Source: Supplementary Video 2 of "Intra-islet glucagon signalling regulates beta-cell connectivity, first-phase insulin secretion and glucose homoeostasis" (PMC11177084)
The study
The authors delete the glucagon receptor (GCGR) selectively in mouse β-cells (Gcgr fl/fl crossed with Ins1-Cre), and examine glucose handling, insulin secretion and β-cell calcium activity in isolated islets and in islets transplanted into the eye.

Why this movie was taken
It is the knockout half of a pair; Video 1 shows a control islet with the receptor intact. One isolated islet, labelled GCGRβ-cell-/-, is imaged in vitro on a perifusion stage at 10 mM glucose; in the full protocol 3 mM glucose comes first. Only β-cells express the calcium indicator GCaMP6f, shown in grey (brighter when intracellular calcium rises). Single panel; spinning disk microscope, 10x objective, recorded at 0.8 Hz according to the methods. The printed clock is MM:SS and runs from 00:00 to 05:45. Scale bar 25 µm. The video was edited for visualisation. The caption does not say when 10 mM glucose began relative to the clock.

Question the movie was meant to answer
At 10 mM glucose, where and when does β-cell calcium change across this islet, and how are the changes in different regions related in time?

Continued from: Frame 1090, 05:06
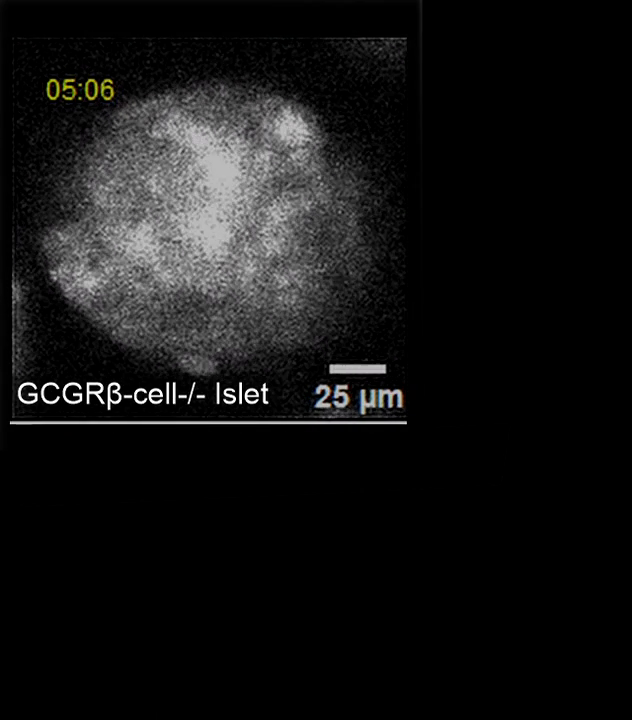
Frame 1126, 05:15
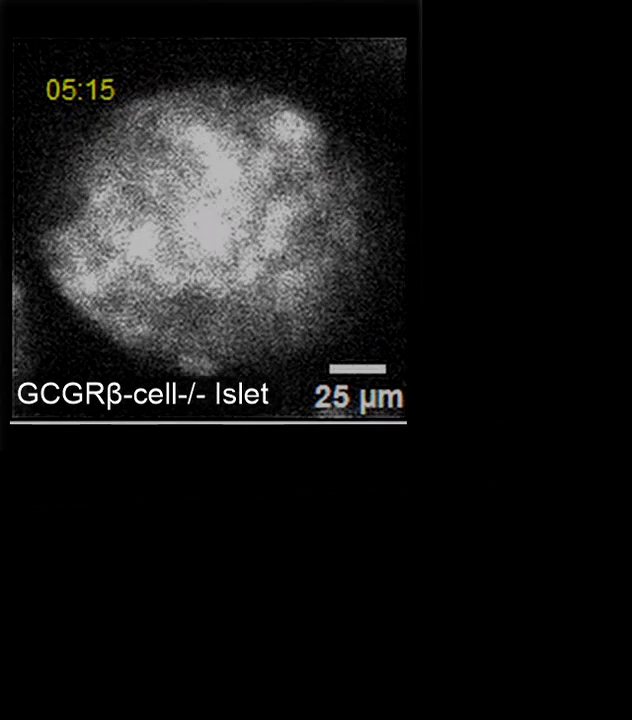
The β-cells now sustain and deepen the shared calcium rise instead of letting it lapse as a brief spike. For the first 2 s little changes. From about 05:10 GCaMP6f climbs in place: the second group's inner cells strengthen to the display's ceiling, its upper cells become distinct by about 05:12, and a band of cells joins the core to the second group by 05:15. In the far half, the patch beyond the core strengthens and links with spots deeper in the islet. Glare may widen the saturated core, but these separate spots are real recruits.

Fast onset followed by a slower climb probably means that gap junctions spread the initial depolarisation, then continued firing built up calcium and brought slower cells to threshold. In the sector below this active belt, cells near the second group's margin are also rising, but the middle stays dim despite strongly active neighbours, so recruitment is broader than before but still incomplete. Weak coupling, low excitability or little indicator could explain that silent part. Since the same knockout islet has shown both isolated and shared rises, loss of β-cell GCGR does not abolish coordination.

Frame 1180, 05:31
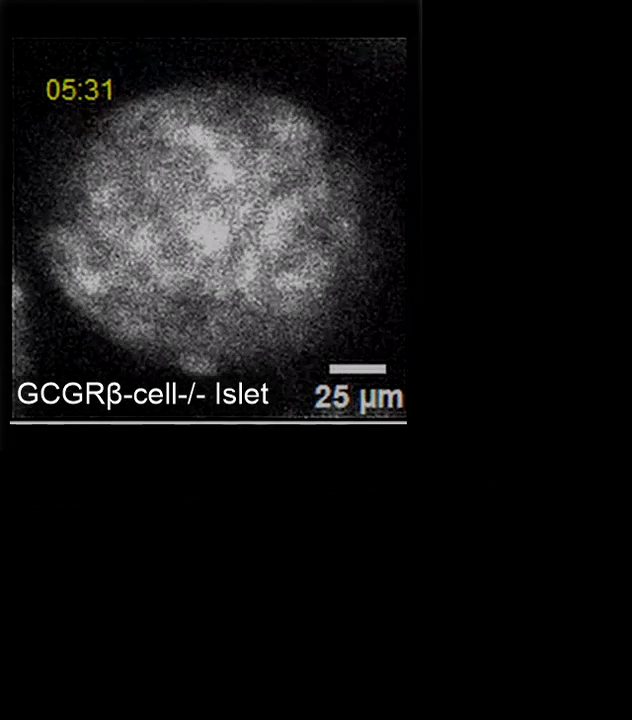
The β-cells bring this shared calcium rise to its broadest extent, then shut down together. Until about 05:20 recruitment grows in place. By 05:22 GCaMP6f is high through the second group and core, in the leading cluster, and in far-half cells toward the outer margin beyond the core, which had barely responded before. The signal is slightly lower by 05:25, lower again by 05:27, and well down in both halves by 05:31. No front crosses the islet, so this cycle is well coordinated at onset and offset, probably through gap junctions. In the sector below the active belt, cells along the margin beside the second group pulse clearly, while the middle rises only as much as glare could explain.

This rise lasted about 20-25 s, the shortest so far. It began before the leading cluster had rested, so it may be a second pulse within one slow episode, ended early by incomplete recovery.

At 05:31 the core stays brightest, perhaps partly because it peaked above the ceiling. Some late-recruited far-half spots outlast the second group's inner cells, which weakens my idea that late recruits depend wholly on that sector's current.

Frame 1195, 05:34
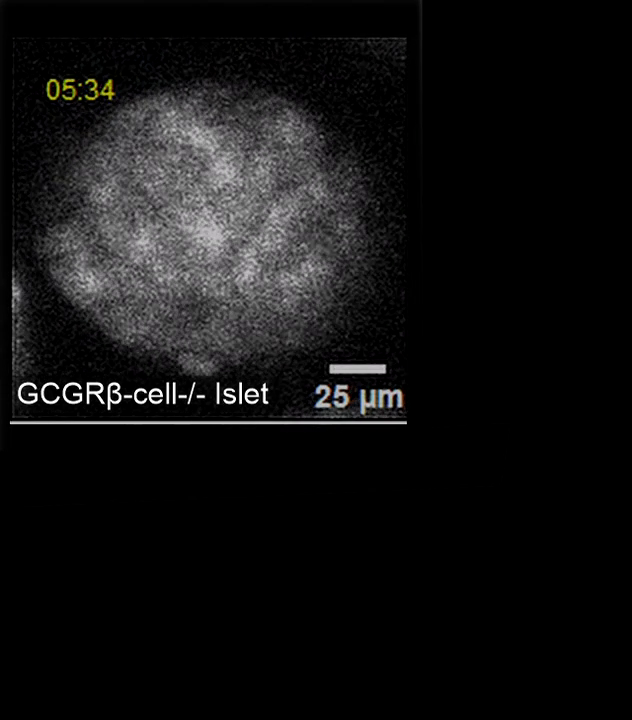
The β-cells in both halves of the islet keep shutting down together, with no region re-firing and no front of decline crossing between them. GCaMP6f falls in place over about 3 s: the core's saturated area shrinks until it is mostly below the display's ceiling by 05:33-05:34, while the other active clusters weaken over the same seconds. Faint patches persist in both halves, so calcium is not yet clearly back to rest everywhere.

The core remains brightest, but its fall alongside the others supports a higher peak over a separately prolonged active phase. GCaMP6f decays faster than this several-second decline, so the cells are probably firing less as pumps clear their calcium, with gap junctions helping to align the shutdown. The haze between clusters also fades; it could be light from active cells outside the focal plane, so some of the apparent uniformity may be optical. Unlike the last shutdown, no cluster now stands out as a strong holdout.

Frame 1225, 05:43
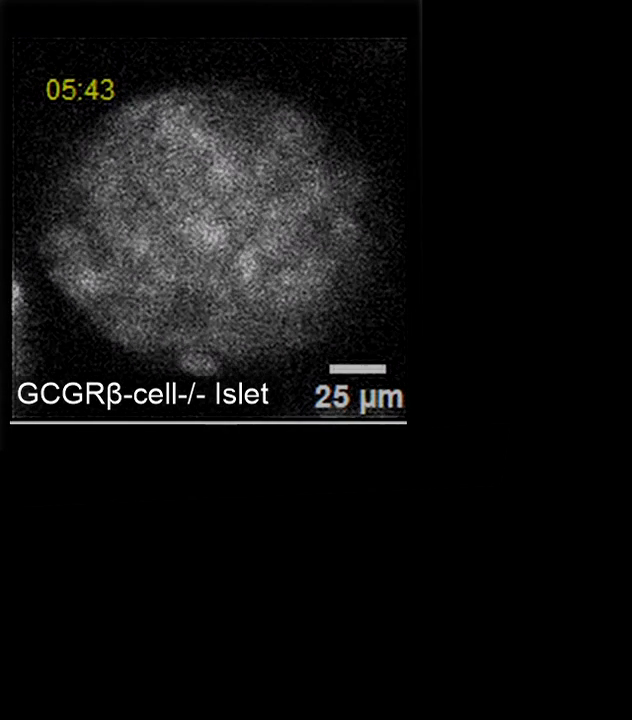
The β-cells continue toward resting calcium without starting another pulse, and the shutdown has slowed into a gentle tail. From 05:34 to 05:43 GCaMP6f weakens in place: the core loses its last near-ceiling signal by about 05:39, the band of cells beside it fades, and the haze between clusters thins. The core, the leading cluster and a compact patch about 20-25 µm from the core remain faintly visible, so recovery is not quite uniform. These remnants could be residual calcium, or cells with more indicator or better focus.

The indicator alone would decay faster than this. Firing has probably largely stopped, while pumps export calcium and ER leak or sparse remaining spikes slow the return.

The islet re-fired together about 24 s into its last decline; only about 20 s of this one have passed, so the absence of a new pulse does not yet show a longer rest. This knockout islet therefore moved from separate regional pulses to broad but incomplete synchrony. Whether losing GCGR made it irregular needs the control.

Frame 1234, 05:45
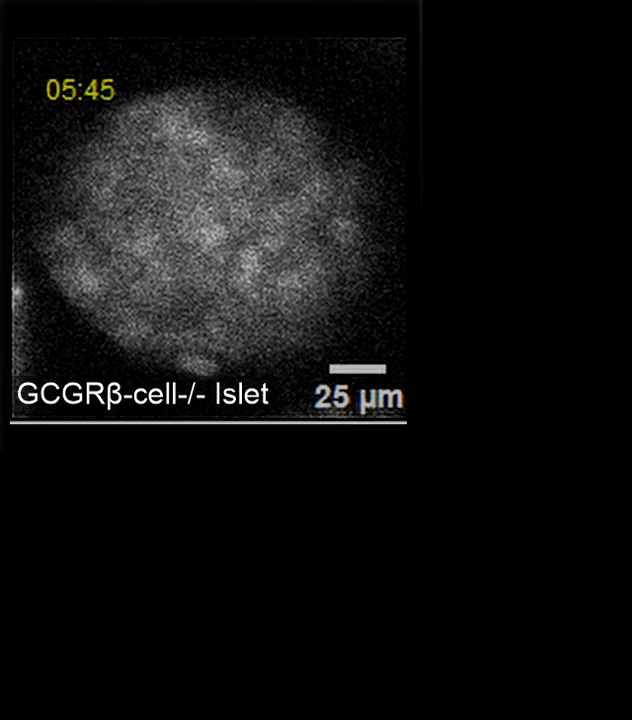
The β-cells stay quiet over these last 2 s, with no new pulse in any region. GCaMP6f in the core, the compact patch beside it and the faint margin spots changes no more than the frame-to-frame flicker. The steep part of the calcium fall is therefore over, but 2 s is too short to tell a slow residual decline from standing differences in indicator or focus.

The recording ends in this quiet phase, so the islet's next step is unknown: it could re-fire together or break up again into regional pulses. Recruitment widened over nearly six minutes, from one sector to both halves. That could be regional oscillators drifting into phase through gap junctions, or slower β-cells still coming on after the glucose step, whose timing is not given. With few cycles from one islet, the trend towards synchrony is suggestive only, and it cannot show what loss of β-cell GCGR changed.

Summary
In mouse β-cells, glucose metabolism closes K-ATP channels, depolarising the membrane so that calcium enters and triggers insulin release. Connexin-36 gap junctions share the depolarisation. In this islet without β-cell GCGR, GCaMP6f stayed low until about 00:33-00:50, when β-cells on one side began a slow regional rise, creeping inward at about 2 µm/s. It peaked around 01:28-01:36 and ended by about 02:20-02:33, leaving the other half quiet. The second group then pulsed alone from about 02:39 to 03:33. From about 03:40 a leading cluster rose, joined at 03:49 by the second group and the deep core. Linking cells followed, filling a wider sector than before by 04:18, and parts of the far half joined from about 04:17-04:36. Calcium fell in both halves from 04:39. At 05:03 the core and far half re-fired, the second group about 1 s later; the islet was broadly active by 05:22, then declined together and was quiet by 05:45. Activity thus went from separate regional pulses to broad, incomplete synchrony, probably through coupling between oscillators of differing excitability.

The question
Partly answered. Calcium rises were regional and repeated. The second group's onsets, at about 00:48, 02:39, 03:49 and 05:04, were irregular. Regions could be independent (02:49-03:33, second group alone), staggered by up to about 40 s (03:46-04:36), or nearly simultaneous with a lag of about 1 s (05:03-05:06). The 04:18 frame shows the largely one-sided response and 05:06 the response in both halves; 00:00, 02:20 and 05:45 show near-rest states. Shutdown was sometimes staggered (01:42-02:20) and later largely shared (04:39-04:50, 05:25-05:34). The paired control islet instead shows, in about 50 s, four islet-wide pulses about 13 s apart, its sampled regions rising within about 1-2 s. That contrast fits poorer coordination without GCGR, but it is one islet each, the clips differ in length, and mouse islets include both fast and slow oscillators (PMC10803032). Saturation, a single plane and the unknown time of glucose arrival also limit exact order and cause, so an effect of GCGR loss needs more islets.

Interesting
1. The leading cluster rose only moderately in the first pulse, sat out the second, led the third, outlasted other cells at 04:50 and never fully rested before the 05:03 re-firing. It could be a temporary pacemaker; in other mouse islets too, wave-initiating cells change between oscillations (PMC11820133). Confidence is moderate for its early activity, low for causation. Silencing it optogenetically, with faster unsaturated volumetric imaging, would test this.

2. The second group pulsed while the core stayed quiet, yet both joined later. This suggests local oscillators with different recovery times rather than a permanently broken link. Confidence is moderate. Dye-transfer FRAP would measure coupling, and stimulating one region at different phases would test refractoriness.

3. The middle of the sector below the active belt gave no clear pulse despite active neighbours, although its edge beside the second group pulsed by 05:22. The silent cells could be poorly coupled, less excitable or low in indicator, and mosaic GCGR deletion might add regional differences. The silence is fairly secure in this plane, its cause unknown. KCl depolarisation, then registered staining for insulin, glucagon and connexin-36 with a GCGR deletion assay, would separate these.

